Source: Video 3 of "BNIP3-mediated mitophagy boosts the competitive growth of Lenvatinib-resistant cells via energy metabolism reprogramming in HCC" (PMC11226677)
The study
The authors grew the human liver cancer line Huh7 in stepwise increasing lenvatinib (3–30 µM) for 6 months to derive a line called Huh7R. They compare it with the parental Huh7 line, alone and in mixed cultures, to study competition between drug-selected and drug-sensitive cells.

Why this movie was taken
It is one of four movies characterising the two lines, each filmed without lenvatinib or with 20 µM lenvatinib. This one shows Huh7R cultured alone without lenvatinib. It is a single greyscale transmitted-light panel with no fluorescent marker, taken on a high content imaging system (Perkin Elmer Operetta) with a 10X objective for 48 h. The methods give one image every 30 min, starting after cell attachment, for the co-culture assays; whether that interval applies here is not stated, and the file has more frames than it would give. No clock or scale bar is visible in the first and last frames.

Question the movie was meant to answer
How do Huh7R cells behave over 48 h in the absence of lenvatinib, in number, shape and survival?

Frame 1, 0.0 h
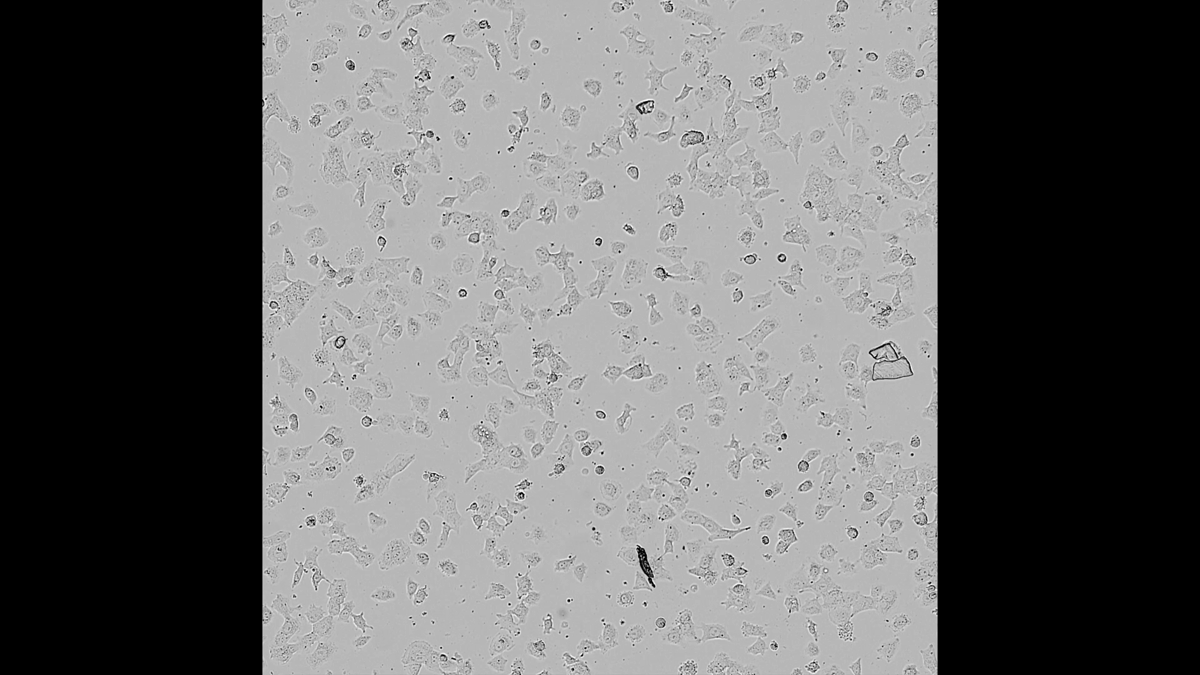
Huh7R cells are epithelial liver cancer cells that survived six months of rising lenvatinib, a multikinase inhibitor of VEGF and FGF receptors, among others. Parental Huh7 is known to depend in part on FGF19–FGFR4 signalling, so Huh7R probably sustains growth and survival signals by another route, though nothing in this movie reports on signalling. Without drug, the cells should attach through integrins, spread by actin-driven protrusion, join neighbours through cadherin junctions, and round up to divide. The experiment asks whether they still do so once the selecting drug is gone, or whether resistance carries a cost in growth or survival.

At the start the population is attached but sparse, with bare substrate between most cells, so space is not yet limiting. Many cells are already flat and polygonal or spindle-shaped, with visible nuclei, and some form small islands. Others have scalloped or spiky edges all round, probably because they are still spreading or ruffling after plating. Scattered compact, high-contrast round cells could be mitotic, poorly attached or dying; one unlabelled frame cannot separate these, but their later behaviour can: division into two, flattening, or fragmentation. Small particles between cells may include remnants of cells that did not survive plating.

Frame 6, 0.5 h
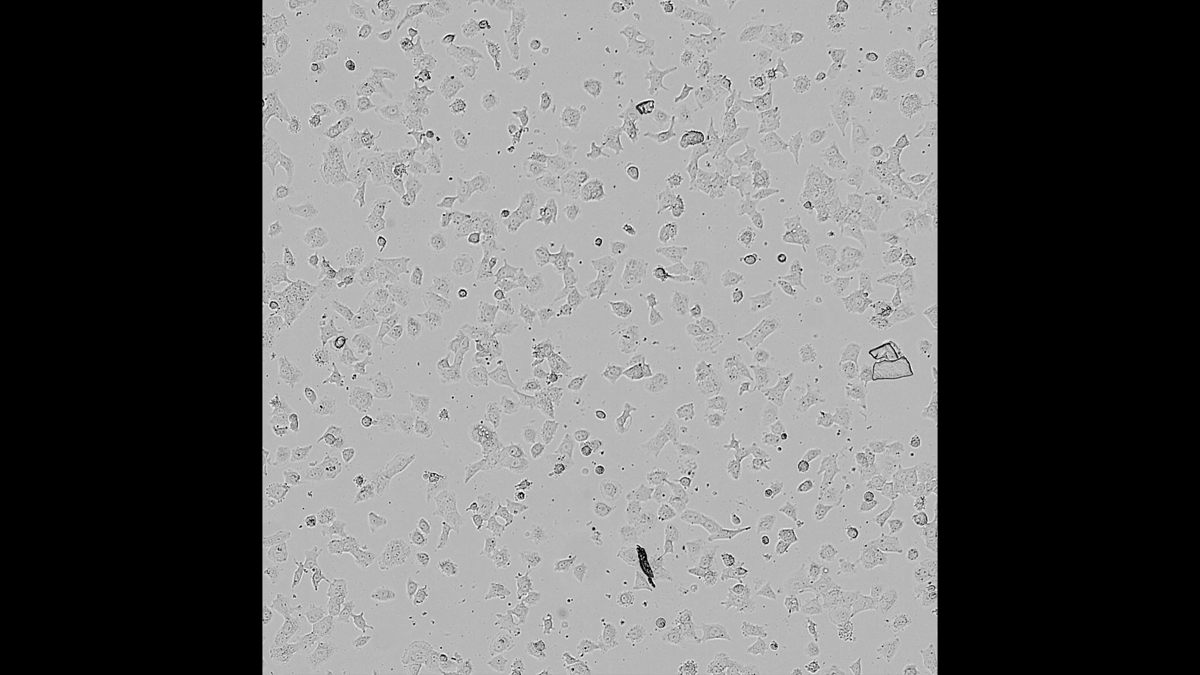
The Huh7R population shows no visible change over this interval: no cell divides, spreads, retracts or fragments, and the compact round cells keep both shape and position. This should not be read as quiescence. Live epithelial cells with scalloped or spiky margins normally remodel their actin-rich edges within minutes, and a cell rounded for mitosis would often progress noticeably in half an hour. Here even the fine protrusions and the small particles between cells stay where they were, so the file is probably repeating a single exposure, which would fit a file with more frames than half-hourly imaging would give.

The stretch therefore says nothing yet about Huh7R motility, division or survival without lenvatinib. It also leaves open whether the round cells are mitotic, poorly attached or dying, and whether the spiky cells are still spreading.

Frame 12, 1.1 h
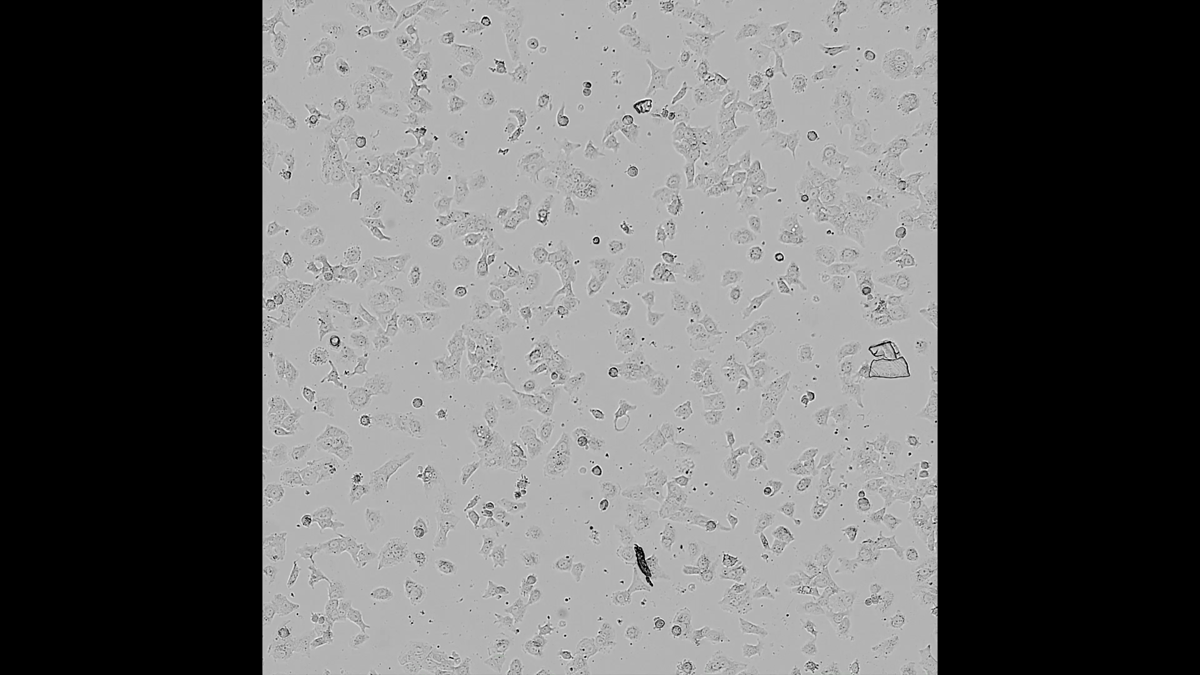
The Huh7R cells are plainly alive and remodelling without lenvatinib. Their shapes change in two steps, with a held image between them, which supports the repeated-exposure reading and fits half-hourly imaging.

Several compact cells flatten. A dark, folded cell beside the upper island becomes a broad, granular cell within one step, and a tailed cell near the centre loses its dense body. This speed suits actin-driven spreading over new integrin adhesions, so some compact cells were probably still settling after plating or re-spreading after mitosis. Of two neighbouring round cells, one becomes paler, with more internal detail, while the other stays compact and may be poorly attached or dead.

Elsewhere, round cells appear where cells had been flat, and a few now sit as close round pairs. Mitotic rounding and division could explain these, but so could retraction or blebbing; daughters that flatten would favour division. Cells also shift within islands, and much substrate remains open.

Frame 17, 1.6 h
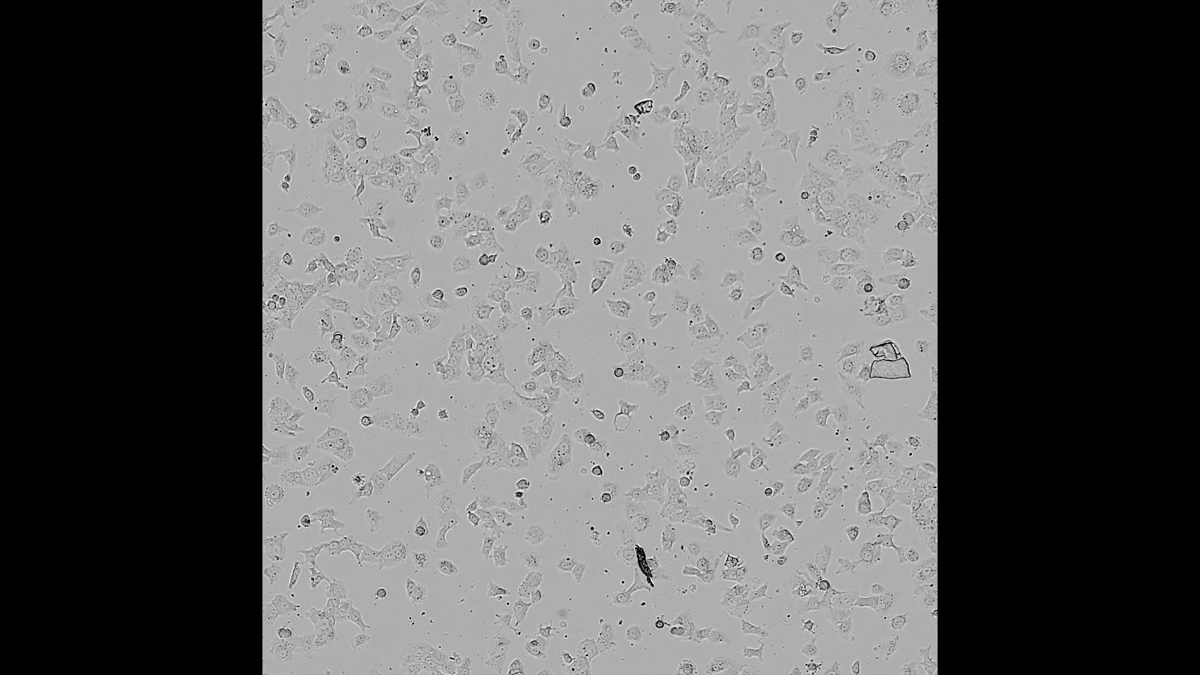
Some Huh7R cells are completing division without lenvatinib, which is the first good evidence that they cycle once the selecting drug is gone. Three isolated round cells (one near the upper centre, one to its right, one at lower left) are each replaced by a close pair of smaller round bodies, as expected when an actomyosin ring cleaves a mitotic cell. Conversely, a dense pair below the large debris fragment gives way to flatter, granular cells in the same place, and a stacked pair at the right margin also loses its compact form. Daughters probably re-spread here by rebuilding integrin adhesions, which favours division over blebbing for at least some of the pairs in the last note.

All this falls in a single image step, so cleavage itself is not resolved. Other flat cells newly round up, perhaps entering mitosis, while several dark round cells stay unchanged and may be dead or poorly attached. Open substrate remains plentiful.

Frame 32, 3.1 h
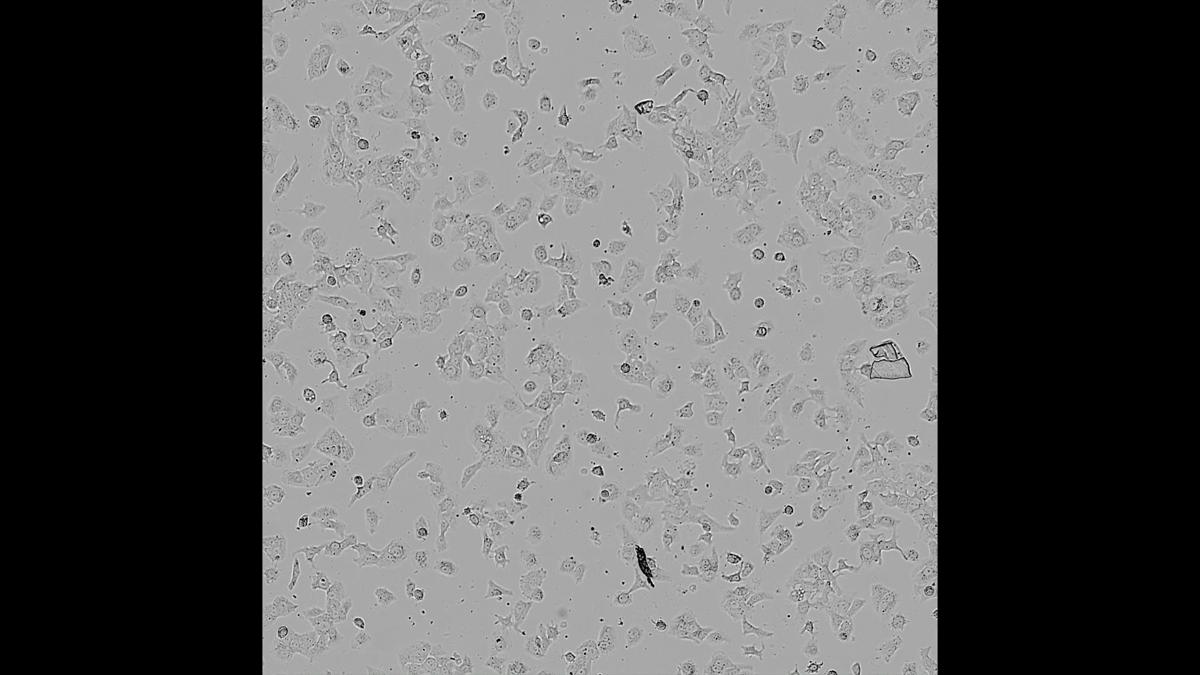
Huh7R cells are running through the shape changes of division without lenvatinib, and individual cells now link the stages. Above the large debris fragment, a round cell becomes a stacked pair at the next update, and half an hour later only flat cells lie there. That round-to-pair-to-flat order supports cleavage followed by daughter re-spreading through new integrin adhesions.

New cells are rounding up too. Left of that group, a spindle cell narrows and then becomes a compact sphere, while the flat cell below it rounds within one update and shows a dark internal bar, possibly a metaphase plate. Mitotic cells typically do this by dismantling adhesions and raising cortical tension; retraction before death cannot yet be excluded.

Of the nearby round neighbours, the darker one has stayed compact for about three hours, which favours poor attachment, death or mitotic arrest over normal mitosis. Open substrate remains, so crowding is not limiting growth.

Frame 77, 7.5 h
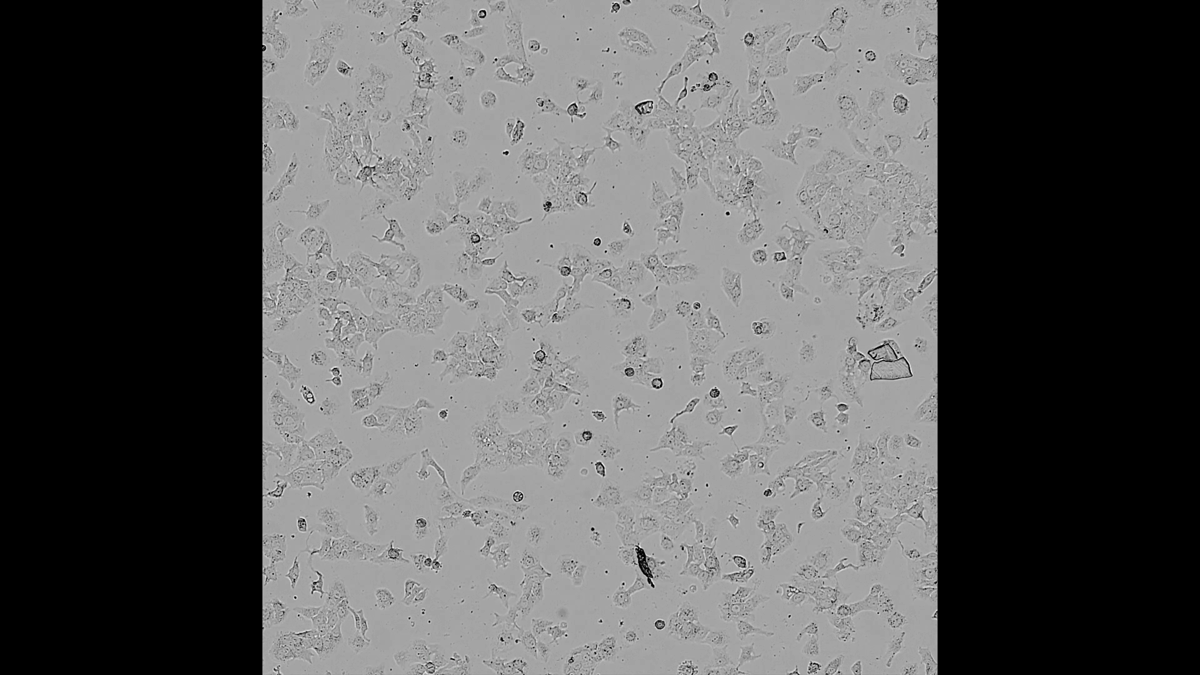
Huh7R cells keep dividing without lenvatinib while joining into larger, flatter groups. In the upper-left island, one round cell becomes a close pair by 3.6 h that stretches into spindle-like cells by 4.6 h; a second beside it splits by 5.5 h, and only flat cells lie there by 6.0 h. At centre-left, a bright-centred round cell turns dark and blebbed at 4.6–5.0 h, splits into two equal round bodies by 5.5 h, and these lie flat by 7.5 h. This clear division shows that a dark, blebbing round cell need not be dying. A pair further down on the left, formed by 6.0 h, is still compact at 7.5 h.

Between the left-hand islands, cells spread and meet, probably through protrusion and new cadherin-based adhesions as well as division.

Other rounded cells do not divide. Of those above the large debris fragment, the sphere that had been a spindle cell is gone by 5.0 h with bare substrate in its place, probably by detachment. The cell with the dark internal bar keeps blebbing undivided to 7.5 h, too long for normal metaphase, and the darker round neighbour is also still compact.

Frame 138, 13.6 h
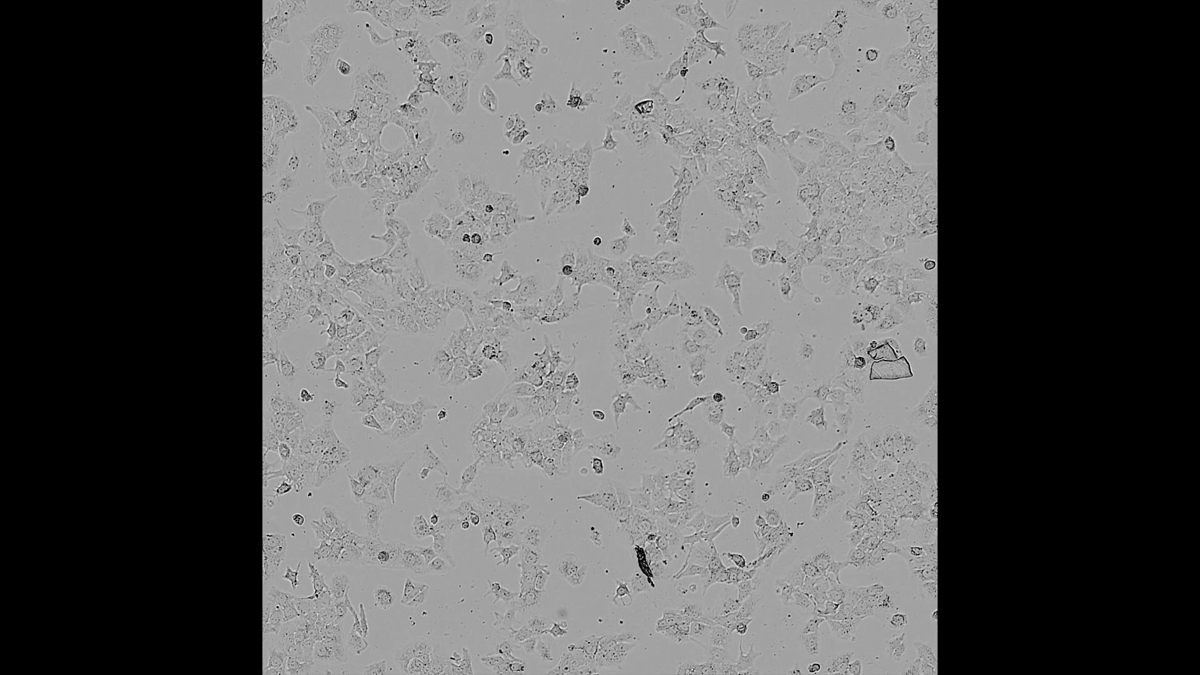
Huh7R cells continue to build epithelial sheets without lenvatinib. On the left and upper right, islands spread and meet into broader sheets, and a chain near the centre closes into an arch that flattens from about 10.5 h. Division adds cells, but much of this gain probably comes from spreading and new junctions. Open substrate remains.

Rounded cells meet different fates. One below the arch is round at 8.5 h and flat by 10.5 h, as after mitosis, though no cleavage is resolved. Left of the arch, a round cell becomes a pair by 9.5 h that is still compact at 13.6 h. Either the daughters are failing to re-attach or the cell fragmented, so a close pair alone does not prove successful division. Near the upper centre, a cell stays round for about four hours, then turns dark and spiky by 12.6–13.6 h. That suggests delayed mitosis or death, though late re-spreading remains possible.

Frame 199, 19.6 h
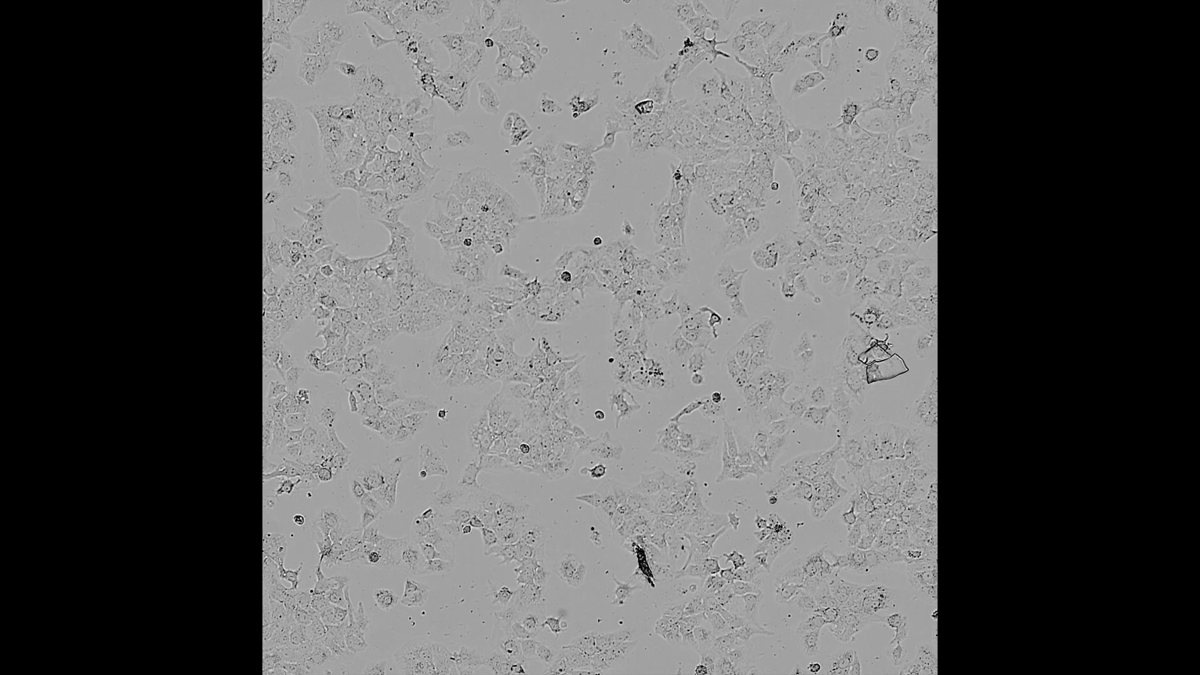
Huh7R cells keep closing their sheets without lenvatinib, now largely by filling gaps from within. In the upper-left sheet, cells advance into an enclosed hole until roughly a quarter of its area remains, while the compact island left of the arch flattens into a broader disc. Actin-driven spreading and new junctions probably do much of this, with division adding cells.

Division-like cycles continue. Below the arch, a small round pair at 16.6 h is flat by 17.6 h. At the upper right, an isolated spindle cell is compact at 18.4–18.9 h and re-extends by 19.4 h, which fits mitosis or temporary contraction, though no cleavage is resolved.

Loss runs alongside growth. Under the arch, a dark sphere appears at the edge of a cell cluster by 14.5 h, where no cell had been rounding; from about 15.4 h dark spherules lie on the neighbouring cells. A dead cell that settled there and broke into apoptotic bodies would explain this. The round cell on the arch's left end never flattens over these six hours. The dark, spiky upper-centre cell now covers a broader area, so re-spreading has become more plausible, though not certain.

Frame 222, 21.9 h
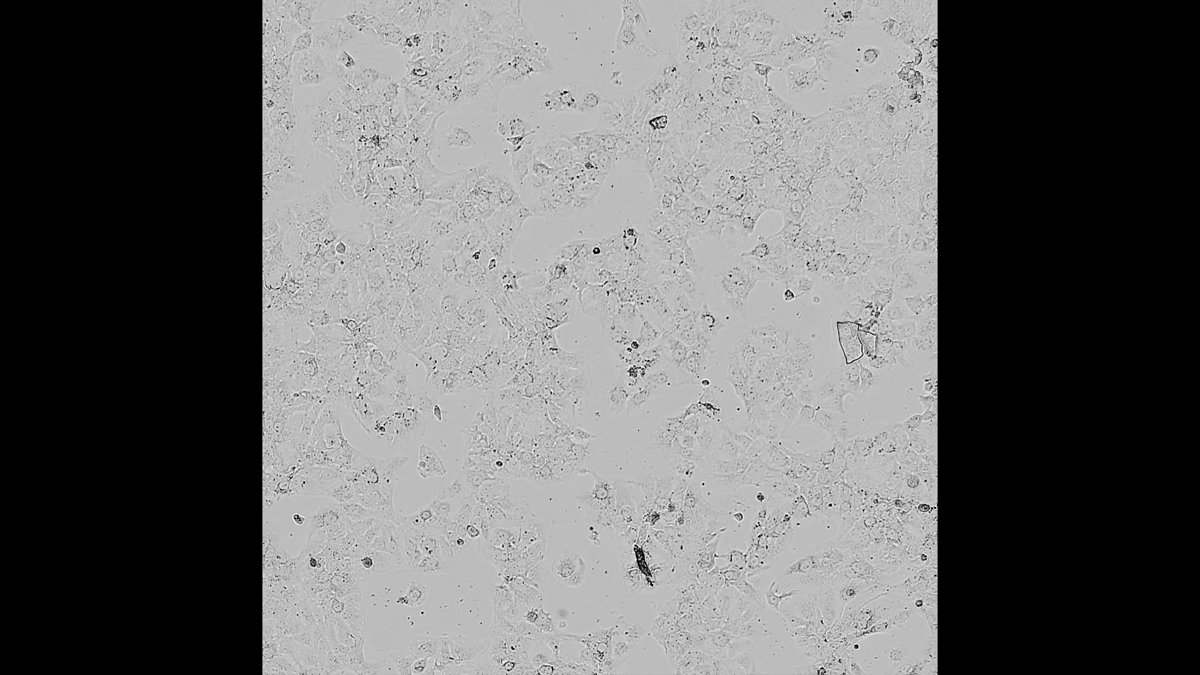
Huh7R cells advance slowly until 21.5 h, then appear in a far more confluent state at the next image: bare substrate drops from about 24% to 17% of the field, twice the loss of the previous 21 h. Left-hand islands that had been separate are one broad sheet, and the slit in the upper-right sheet has shrunk to a small hole. Spreading and division could not plausibly do this in under half an hour. The companion film of parental Huh7 breaks at the same update, and here the dark elongated fragment and several isolated cells hold position, so acquisition probably paused over the same field, and label times from here may understate real age. The direction fits sustained expansion without lenvatinib, but no rate can be read across the gap.

Before it, a compact cell at the upper right rounds by 20.0 h and flattens by 20.4 h, while a spindle cell left of the debris sheet contracts by 21.1 h and is compact and lobed at 21.5 h, possibly entering mitosis. The dark upper-centre cell has given way by 21.5 h to a broad cell ringed by dark granules, and spread cells remain there after the break. This favours re-spreading, although its breakup onto a flat neighbour would look similar.

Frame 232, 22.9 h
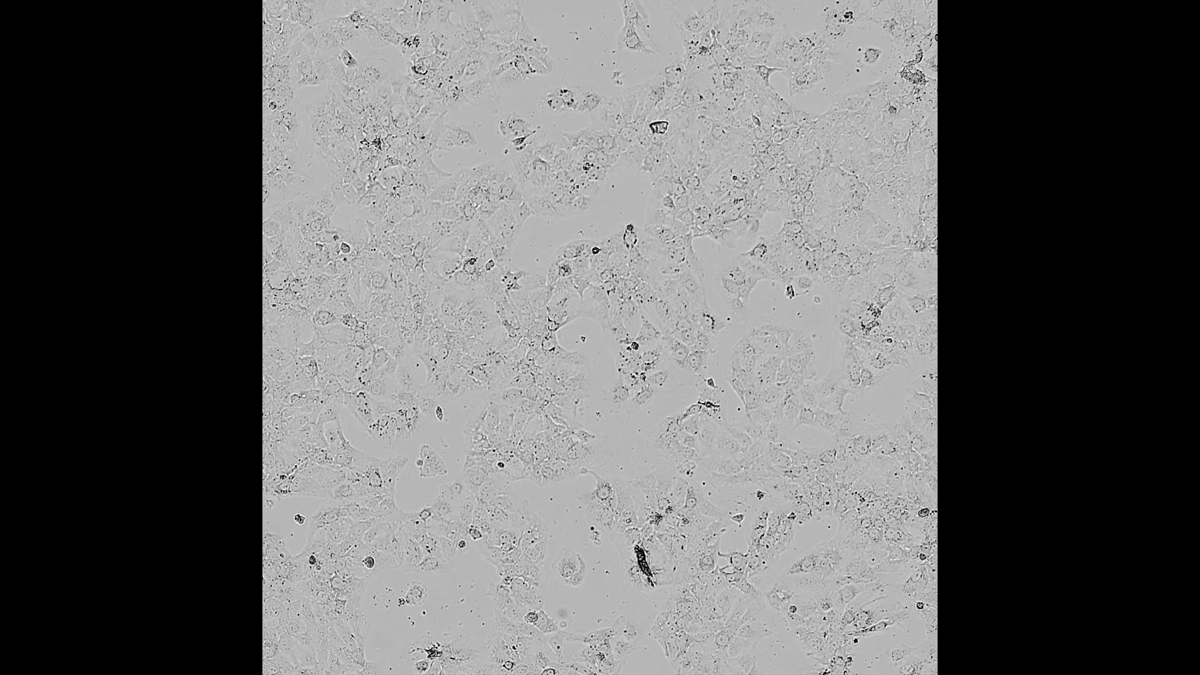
Huh7R cells keep turning over within the sheets without lenvatinib, but gain little new ground over these two image updates; most gaps persist, and the substrate is still not fully covered.

At lower right, a spiky, arm-bearing cell broadens by 22.4 h and lies flat and granular by 22.9 h, probably by actin-driven re-spreading. A pale round cell in the sheet above it is gone by 22.4 h with flat cells in its place, which fits re-spreading after mitosis, though no cleavage is seen and detachment is possible.

Other cells move toward loss. A pale round cell right of centre becomes small and angular by 22.4 h, and the isolated round cell at upper right contracts by 22.9 h. Shrinkage suggests death, without proving it. A dark branched body near the lower-left edge appears in one update and could be a collapsed cell or settling debris.

The large debris fragment leaves by 22.4 h; attached cells remain where it lay, so this is not cell loss.

